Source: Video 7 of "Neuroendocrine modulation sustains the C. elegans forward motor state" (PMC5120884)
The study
The authors examine the anatomy, development and function of RID, a single neuron whose axon runs along the dorsal nerve cord, and test what it does in locomotion using ablation, mutants, calcium imaging and optogenetics.

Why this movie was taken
It is part of the optogenetic tests. One young adult (strain given as ZM9315 in the caption, ZM9351 in the strain table) expresses Chrimson, a red-light-activated cation channel, restricted to RID. It was fed retinal and crawls on a thin agar plate without food. A 635 nm laser is switched on during reversals; the printed label gives LASER OFF or LASER ON. Single panel, dark-field infrared imaging, 10x objective: the worm is bright on a dark background, with a white outline drawn around it. A circle marks the head, at the left at the start. A motorised stage keeps the worm centred, so position in the frame does not show travel. Acquired at 30 frames/s; the printed clock runs from 0 to 17 s. No scale bar.

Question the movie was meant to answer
What does the worm's movement do, if anything, when RID is stimulated during a reversal?

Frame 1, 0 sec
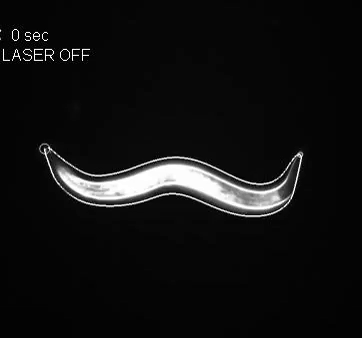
The worm crawls by passing dorsoventral bends along its body. It lies on its side, so these bends fall in the plane of the agar. From other work, cholinergic motor neurons contract body-wall muscle on one side while GABAergic neurons relax the opposite side. B-type motor neurons, with the premotor interneurons AVB and PVC, drive forward waves from head to tail. A-type motor neurons, with AVA, AVD and AVE, drive reversal waves from tail to head, and the two circuits compete. RID has its cell body in the head and sends its axon along the dorsal cord, where it could influence motor output along much of the body, probably partly through neuropeptides. Chrimson with retinal should let red light depolarise RID, testing whether its activity can alter a reversal already under way.

At present RID is not being driven by the laser, so this is the unstimulated baseline. The body holds three smooth, alternating bends, about one and a half waves, with neither a tight coil nor a limp, straight stretch, so the muscles are alternating in the coordinated way crawling requires. One posture cannot show which way the wave travels, so whether the worm is advancing, reversing or pausing remains open.

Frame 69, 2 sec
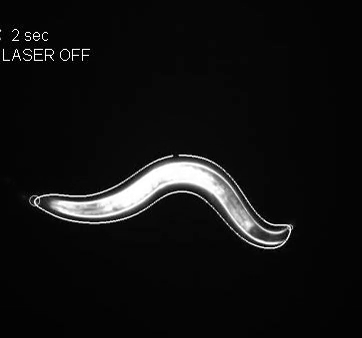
The worm is crawling forward: body-wall contraction is passing from head to tail, which settles the direction left open earlier. I take as head the end with a darker core, about 17% of body length, that stops bluntly at the bright gut, as the pharynx does where it meets the intestine. The larger tracking circle sits on the other tip, so it probably marks the tail here. The bend behind this head at 0 sec has travelled back to lie in the rear quarter by 2 sec. Meanwhile the head has swung to the opposite side, sent that bend to mid-body, and swung back to start another. This is roughly one full undulation in a little over 2 s, and it drives the worm head-first over the agar at about 17% of body length per second.

B-type motor neurons, with AVB behind them, are probably dominant and the reversal circuit held down. Other work shows that B-type neurons sense bending in front of them and bend the same way behind it, which helps pass the wave rearward (PMC5780042). In the last few tenths of a second the worm almost stops. RID is not being driven by the laser, so this is unstimulated forward crawling and not yet the reversal the stimulus is meant to challenge.

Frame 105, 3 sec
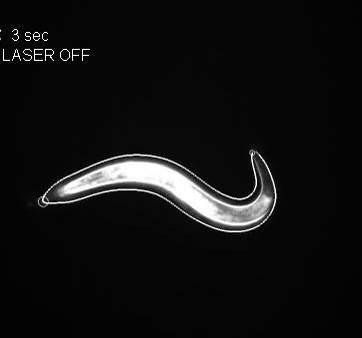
The worm is still crawling forward without RID stimulation, but its pace is uneven. The mid-body bend barely moves at first, then travels tailward faster and faster into the rear half, about 13% of body length in all, while the bend ahead of the tail flattens and runs out. The worm's progress over the agar follows the same course, from about 3% of body length per second to about 10%, so the slowing noted at 2 sec was a brief lull and not the end of the run.

Meanwhile the head curls round by well over a right angle to the mid-body. Head motor neurons such as SMD and RMD are probably holding muscle contracted on that side, with the opposite side relaxed, while the B-type neurons behind lag. Work elsewhere shows that the forward circuit has at least two regions able to generate rhythm independently (PMC5780042), so head and body need not advance in step. A dip in AVB drive is an alternative. Because the worm slows and recovers on its own, a brief change of pace under the laser would be weak evidence of a RID effect.

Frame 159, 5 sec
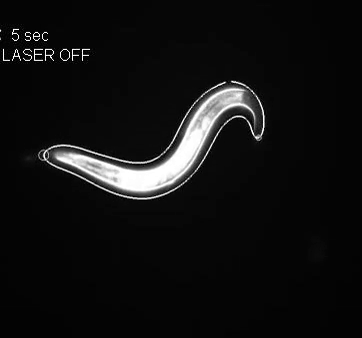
The worm is still crawling forward without RID stimulation, but more slowly: it has passed only about half an undulation in nearly 2 s, against roughly a full one in the first 2 s. Its posture is now nearly the mirror image of that at 3 sec. The deep bend behind the head has moved back to mid-body, the former mid-body bend has reached the tail, and the head has uncurled and curled to the other side.

The advance again pauses and recovers. The deep bend moves back quickly at first, then hardly at all for most of a second between about 4 and 5 s, and then speeds up; the worm's travel drops to a few per cent of body length per second and rises again with it. During the stall the head keeps curling, so motor drive has not failed everywhere. Head motor neurons are probably recruiting muscle on the new side while the rearward spread by B-type neurons lags. That slightly favours loose coupling between head and body rhythms over a general dip in AVB drive, though posture alone cannot separate them. A slowed, halting forward run is therefore part of this worm's baseline.

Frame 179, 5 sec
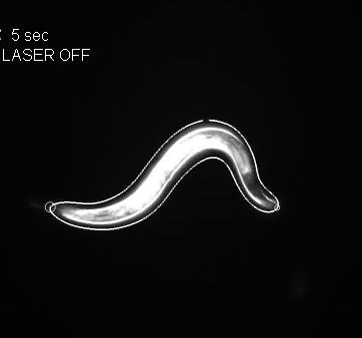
The worm is still crawling forward without RID stimulation, and for this stretch the wave travels smoothly. The bend behind the head and the one at mid-body both shift about a fifth of a body length tailward, roughly a quarter of an undulation in about two-thirds of a second. The worm advances over the agar at about 13% of body length per second, without the stall of the previous interval.

The head first straightens and then bends to the opposite side, starting the next half-wave. Head muscle has probably switched sides under neurons such as SMD and RMD, while cholinergic B-type neurons excite one side of the body and GABAergic D-type neurons relax the other. This time the head's switch and the rearward advance run together, so any weak coupling between head and body is intermittent. Forward drive shows no sign of fading, and there is still no reversal on which to test RID.

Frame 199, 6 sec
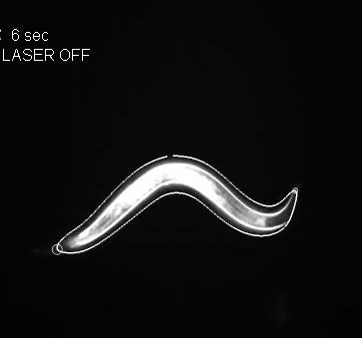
The worm is still crawling forward without RID stimulation, and the half-wave that began in the head at 5 sec has grown into a full bend. Its deepest point lay near the front of the pharynx and has now moved back close to the place where pharynx meets gut. Judged against this internal landmark, contraction is spreading tailward through the body wall. The bend ahead of it in the wave shifts by roughly a sixth of a body length to about mid-body, without stalling, while the rearmost bend runs out at the tail.

The mid-body bend becomes shallower as it travels back, and across this forward run bends are deepest near the head and shallowest near the tail. Head motor neurons probably drive muscle strongly, with weaker drive or greater passive stiffness further back; muscle force cannot be read from posture alone. Two successive stretches of steady tailward travel, at about 14% of body length per second over the agar, give a clear picture of this worm's forward crawling, so a switch to reversal should be easy to recognise.

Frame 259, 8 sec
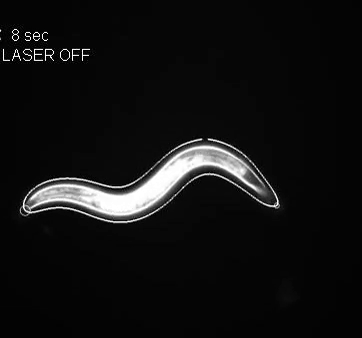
The worm stops crawling forward and begins to reverse without RID being stimulated. It first stands almost still for about a second: the mid-body bend hangs in place, the bend behind the head flattens and the head uncurls. Then, just before 8 s, the tail swings across within roughly a third of a second and waves travel the other way. The bend near the tail moves to just behind mid-body, the mid-body bend shifts about a fifth of a body length headward, and the tail begins another bend. The worm slides tail-first over the agar at about 25% of body length per second, faster than most of its forward crawling.

AVB and B-type drive probably fades first, letting AVA and A-type motor neurons take over; work elsewhere shows that A-type neurons can generate reversal rhythm themselves (PMC5780044). The pause may be the moment when neither circuit dominates. There is no deep coil, so the worm did not make an omega turn.

The trigger is not visible, but worms off food often reverse spontaneously. This is the state the stimulus is meant to challenge. Because the worm changes direction unprompted, a RID effect must rest on tight timing to the laser and on repeats. RID's own activity is not measured here.

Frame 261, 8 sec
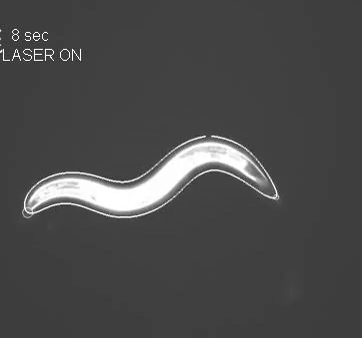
Chrimson in RID now receives red light, about 0.7 s after the worm began to reverse, so the trial does test what RID does during a reversal under way. The laser label and the background brightening appear together, so the label probably marks the true onset, and the brighter body reflects added light rather than a change in the worm. The worm continues the same pattern through onset: bends edge headward, and the tail and head keep moving as before. No stall or change of wave direction is visible.

Chrimson opens within milliseconds, so RID is probably beginning to depolarise, though its activity is not seen. Any neuropeptide release would act more slowly, so this brief interval is too short to judge an effect. If RID opposes reversal, the tail-to-head waves should weaken, stop or give way to forward crawling; but spontaneous reversals also end, so timing will matter.

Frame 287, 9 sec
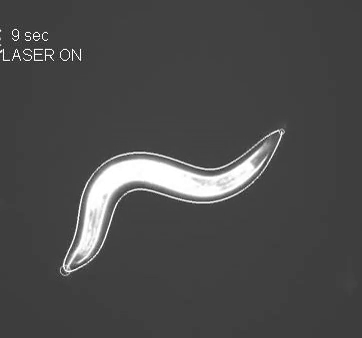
The worm keeps reversing through roughly its first second of RID illumination, with contraction passing from tail to head. The bend in front of the tail moves headward by more than a quarter of a body length, and the one near mid-body does the same into the front third. The foremost bend runs out through the head, which swings to the opposite side. This amounts to nearly half an undulation in 0.9 s, and the worm moves tail-first at about 20 to 25% of body length per second, faster than its average forward pace and without its stalls.

AVA and A-type motor neurons are probably driving this wave, with coupling between neighbouring segments carrying it headward. The tail starts an opposite bend behind the one that has left, so the rhythm renews itself while the light is on.

Depolarising RID, if it occurs, therefore does not stop A-type output at once. A slower action through peptides remains possible. Controls without retinal would help separate any RID effect from a response to light.

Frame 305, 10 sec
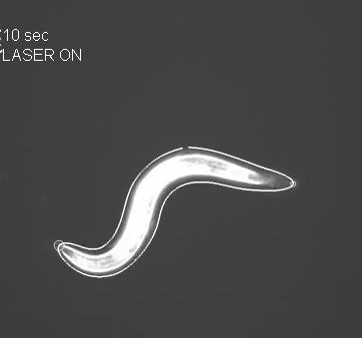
The worm keeps reversing with RID illuminated. The bend behind mid-body at 9 sec moves headward by about 15% of body length to mid-body, while the bend ahead of it runs out through the head, leaving the head nearly straight. The wave advances steadily, about a quarter of an undulation in 0.6 s, close to the pace just before it, so the reversal has neither sped up nor weakened as stimulation continues.

The tail keeps curling to the side it began bending toward at 9 sec, and that curl becomes a full bend in the rear quarter. Posterior A-type neurons, such as DA9 and VA12, are probably shaping this bend while their neighbours take it up in turn toward the head.

With light on for about one and a half seconds, a neuropeptide effect from RID becomes more plausible, but nothing in the wave shows it yet. Either RID output is slow or weak here, or the reversal circuit is strong enough to override it.

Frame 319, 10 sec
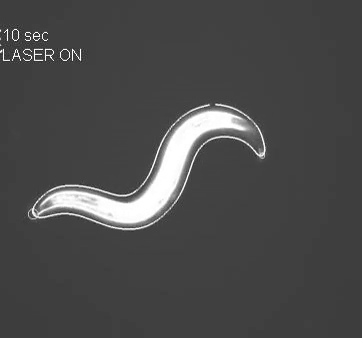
The worm sustains its reversal after about 2 s of RID illumination, and its tail completes another side-to-side alternation. The full bend in the rear quarter at the previous moment travels headward by about 15% of body length, while the one ahead of it moves from mid-body into the front quarter, where the head, nearly straight before, is drawn into a hook. The tail straightens midway and then curls to the opposite side, founding the next half-wave. The wave covers a quarter to a third of an undulation in half a second without a stall, at or slightly above the previous pace.

Muscle near the tail has probably switched sides under posterior A-type neurons, with segment-to-segment coupling relaying the earlier bend headward. Because bends keep their depth as they reach the head, coupling along the cord looks good. The small gain in pace is too slight to credit to RID, and it is not the slowing expected if RID were promptly shutting down reversal drive; sustained AVA activity could explain it.

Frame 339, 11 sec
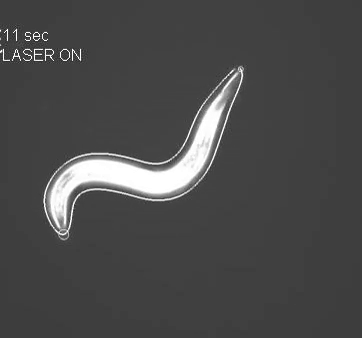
The worm keeps reversing with RID illuminated, now for more than 2 s, and the rhythm remains whole from tail to head. The bend behind mid-body travels headward about a fifth of a body length in roughly two-thirds of a second and passes mid-body without a stall. The wave pace is close to the previous one, but the worm's backward travel over the agar slips from about 25 to about 16% of body length per second, perhaps because the deep tail bend now points across its path.

The tail curls steadily further toward the side it had just chosen, until it lies almost at a right angle to the body. Posterior A-type neurons are probably holding drive on that side. Meanwhile the head hook runs out and the head straightens quickly, as the foremost bend leaves through it.

The worm shows no lapse into forward crawling. Slower travel could be a first sign of RID weakening the reversal, but a change in posture alone would also explain it.

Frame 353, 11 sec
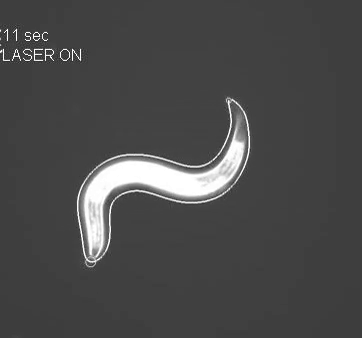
The worm's reversal runs down about 3 s into RID illumination. For the first few tenths of a second the bends still move headward, the front one by a little over a tenth of a body length. Then the wave all but stops along the body, and tail-first travel falls from about 15 to under 10% of body length per second. The bend in the rear quarter hardly moves, and the tail merely straightens.

Only the head stays active. It curls steadily further to one side until it stands at more than a right angle to the mid-body, instead of letting the arriving bend run out at the nose as earlier in the reversal. A-type drive from AVA is probably fading along the cord while head motor neurons such as SMD and RIV contract one side, the usual way a worm begins a turn out of a reversal.

The stop comes while the light is on, as expected if RID opposes reversal. A delay of 3 s would suit slow peptide signalling, but worms also end reversals unprompted after a few seconds, so the timing alone does not decide it.

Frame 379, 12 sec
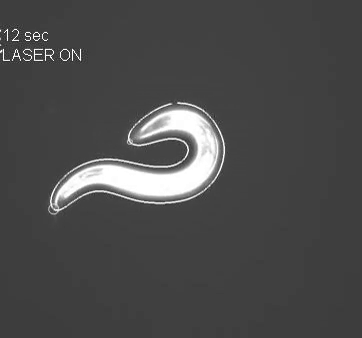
The worm switches from reversal to forward movement through a deep turn while RID is still illuminated, roughly 3 to 4 s after light onset. After a brief standstill the head folds right round in about 0.3 s until it points back toward the tail. Then the fold spreads tailward and the body begins to slide round it head-first, at only about 5% of body length per second. The boundary behind the fold moves back by about a tenth of body length, and the rearmost bend flattens as it nears the tail.

Head motor neurons such as SMD and RIV are probably contracting one side of head and neck strongly, while AVA drive has fallen and AVB and B-type neurons begin passing the bend rearward. The posture is like an omega turn, although the head does not touch the body.

This is the outcome expected if RID favours forward movement. However, in worms searching off food, reversals longer than half a body length are often followed by omega turns (PMC8570696), and this one covered roughly 0.8 of a body length. A spontaneous reversal and turn would look the same; RID activity is unmeasured.

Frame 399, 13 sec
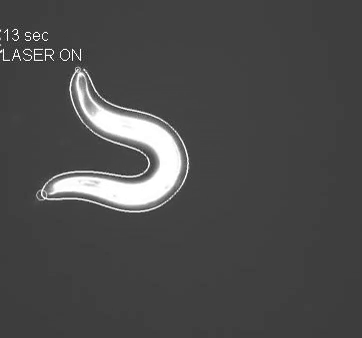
The worm opens its deep turn and carries the fold down its body as a forward wave, with RID still illuminated. The fold travels about 20% of body length to mid-body as the head pulls away from the tail. The head then swings rapidly to the opposite side, starting a new bend behind it, while the bend at the tail hardly changes. The worm creeps forward over the agar at about 5 to 10% of body length per second, then nearly stops by the end of this interval.

Head motor neurons have probably switched sides, and AVB-supported B-type neurons relay the earlier contraction rearward, each segment taking up the bend of the one in front. The head leads and the wave follows, the opposite of the order during reversal, so the forward circuit is now setting the rhythm.

RID may be supporting this change, since the light has been on throughout. But the head swing and the travelling fold are also the ordinary second half of a reversal-and-turn sequence, and the near-stop shows that forward drive is not yet strong.

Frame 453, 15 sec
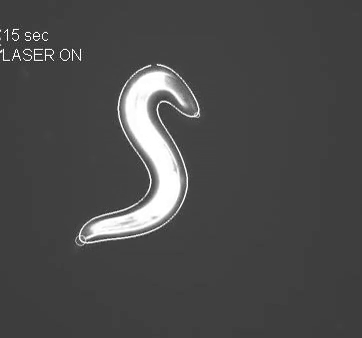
The worm pauses, then resumes forward crawling while RID is still illuminated. For about the first second the mid-body bend scarcely moves and the worm stays in place on the agar, while the head straightens and starts to curl the other way. The head then folds almost back on the body, the deepest head bend so far, and both bends move tailward, the mid-body one by about a tenth of body length overall. Travel picks up to just under 10% of body length per second.

Head motor neurons such as SMD and RMD probably drive this fold, with B-type neurons relaying it once AVB drive builds. As in the stalls before the light, the head keeps bending while the body wave is held, which again suggests loose coupling between head and body rhythms.

The fold lies opposite the one at 12 sec, as expected when a deep turn feeds into forward undulation. RID may favour this recovery, but the pause shows that its stimulation does not force steady forward crawling, and a halting restart also fits spontaneous behaviour.

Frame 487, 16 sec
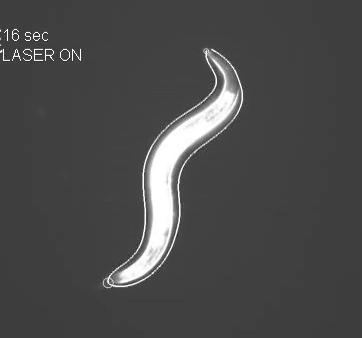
The worm opens its deep fold and passes it down the body, so the restart at 15 sec becomes continuous crawling with RID still illuminated. The head unfolds rapidly and swings to the opposite side. The fold moves back by about a quarter of a body length and becomes a shallower mid-body bend, while the bend ahead of it nears the tail. Faint agar marks drift the opposite way, so the wave does propel the worm, head-first at about 12% of body length per second.

Head motor neurons have probably switched sides, while AVB-supported B-type neurons relay the earlier bend without the previous stall. The wave covers about a third of an undulation in roughly 1.1 s, and the worm travels no faster than its average forward pace before the light, so RID activation brings no obvious extra speed at this stage.

Continuous recovery fits RID favouring forward crawling, but also a normal turn exit.

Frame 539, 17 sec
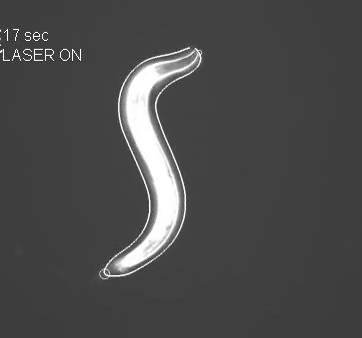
The worm now crawls forward steadily with RID still illuminated. The head first curls further to one side, then swings across within about half a second and curls the other way, while its earlier bend travels from just behind the head to the rear third without stalling. This is roughly three-quarters of an undulation in about 1.7 s. The worm's travel rises to about 20% of body length per second on average, with a brief peak near 30%: faster than the halting restart and than its average forward pace before the light, though not above the fastest moments then.

Head motor neurons are probably renewing the rhythm, and AVB-supported B-type neurons relaying it, now with head and body in step.

Light therefore came on near the start of a reversal, which continued for about 3 s before a deep turn into sustained forward movement. RID may bias this transition and then strengthen the forward run, perhaps through slow peptide signalling, but one trial without light-off or no-retinal controls cannot exclude a spontaneous ending and a normal gain in pace after a turn.

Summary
The worm crawls by alternating contraction of its dorsal and ventral body-wall muscles. From other work, AVB and B-type motor neurons drive head-to-tail forward waves, while AVA and A-type neurons drive reversals. RID's dorsal-cord axon could bias this competition, probably partly by releasing peptides.

The head is the end with the dark, blunt-edged pharynx. In the study's companion forward trial the circled head shows the same pharynx and leads the crawling, so the larger circle here probably marks the tail, although the background places the head there.

The worm crawled forward with brief stalls from 0 to about 7 s (2, 3 and 5 s), stood still for about a second, and began reversing just before 8 s. Red light reached RID about 0.7 s later. The reversal continued at a brisk pace, near 20 to 25% of body length per second, for about 3 s (9 to 11 s) and then ran down. Near 12 s the worm folded its head deeply and started forward waves, paused around 14 s, folded to the opposite side (15 s), and crawled forward continuously by 16 to 17 s with the light still on. Its body axis ended roughly 70 degrees from its starting direction.

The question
The movie answers only partly. After light onset during a reversal, the worm kept reversing (10 s), stopped and made a deep turn (12 s) and then crawled forward (17 s). RID stimulation was therefore followed by a change to forward movement, but not at once. Forward travel was slow at first and reached about 20% of body length per second at the end, above the pre-light average of roughly 13 but not above its peaks.

Causation is not shown: RID activity was not measured, and long spontaneous reversals often end in omega turns (PMC8570696). Many trials with no-retinal and light-off controls are needed.

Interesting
1. The worm went on reversing for about 3 s under light. The delay could reflect slow peptide signalling, or no RID effect at all. Confidence is low. Compare latencies in many light-on and sham trials, with and without FLP-14, a peptide reported in RID (PMC13732711).

2. The worm left its reversal through a deep head fold, then a deep opposite one. RID could influence turning as well as direction, or this could be the usual reversal-and-turn sequence. I am sure of the folds, unsure of RID's role. Identify the ventral side by the vulva, then compare turn depth and side after light or RID ablation.

3. During forward crawling, before the light and again at 14 s, the mid-body wave stalled while the head kept curling; the reversal ran faster and without such stalls. Head and body rhythms may be loosely coupled in forward crawling, where work elsewhere finds at least two independent rhythm generators (PMC5780042). I am sure of the stalls, and confidence in the mechanism is low. Measure curvature along the body while imaging B-type neurons, and perturb AVB coupling.

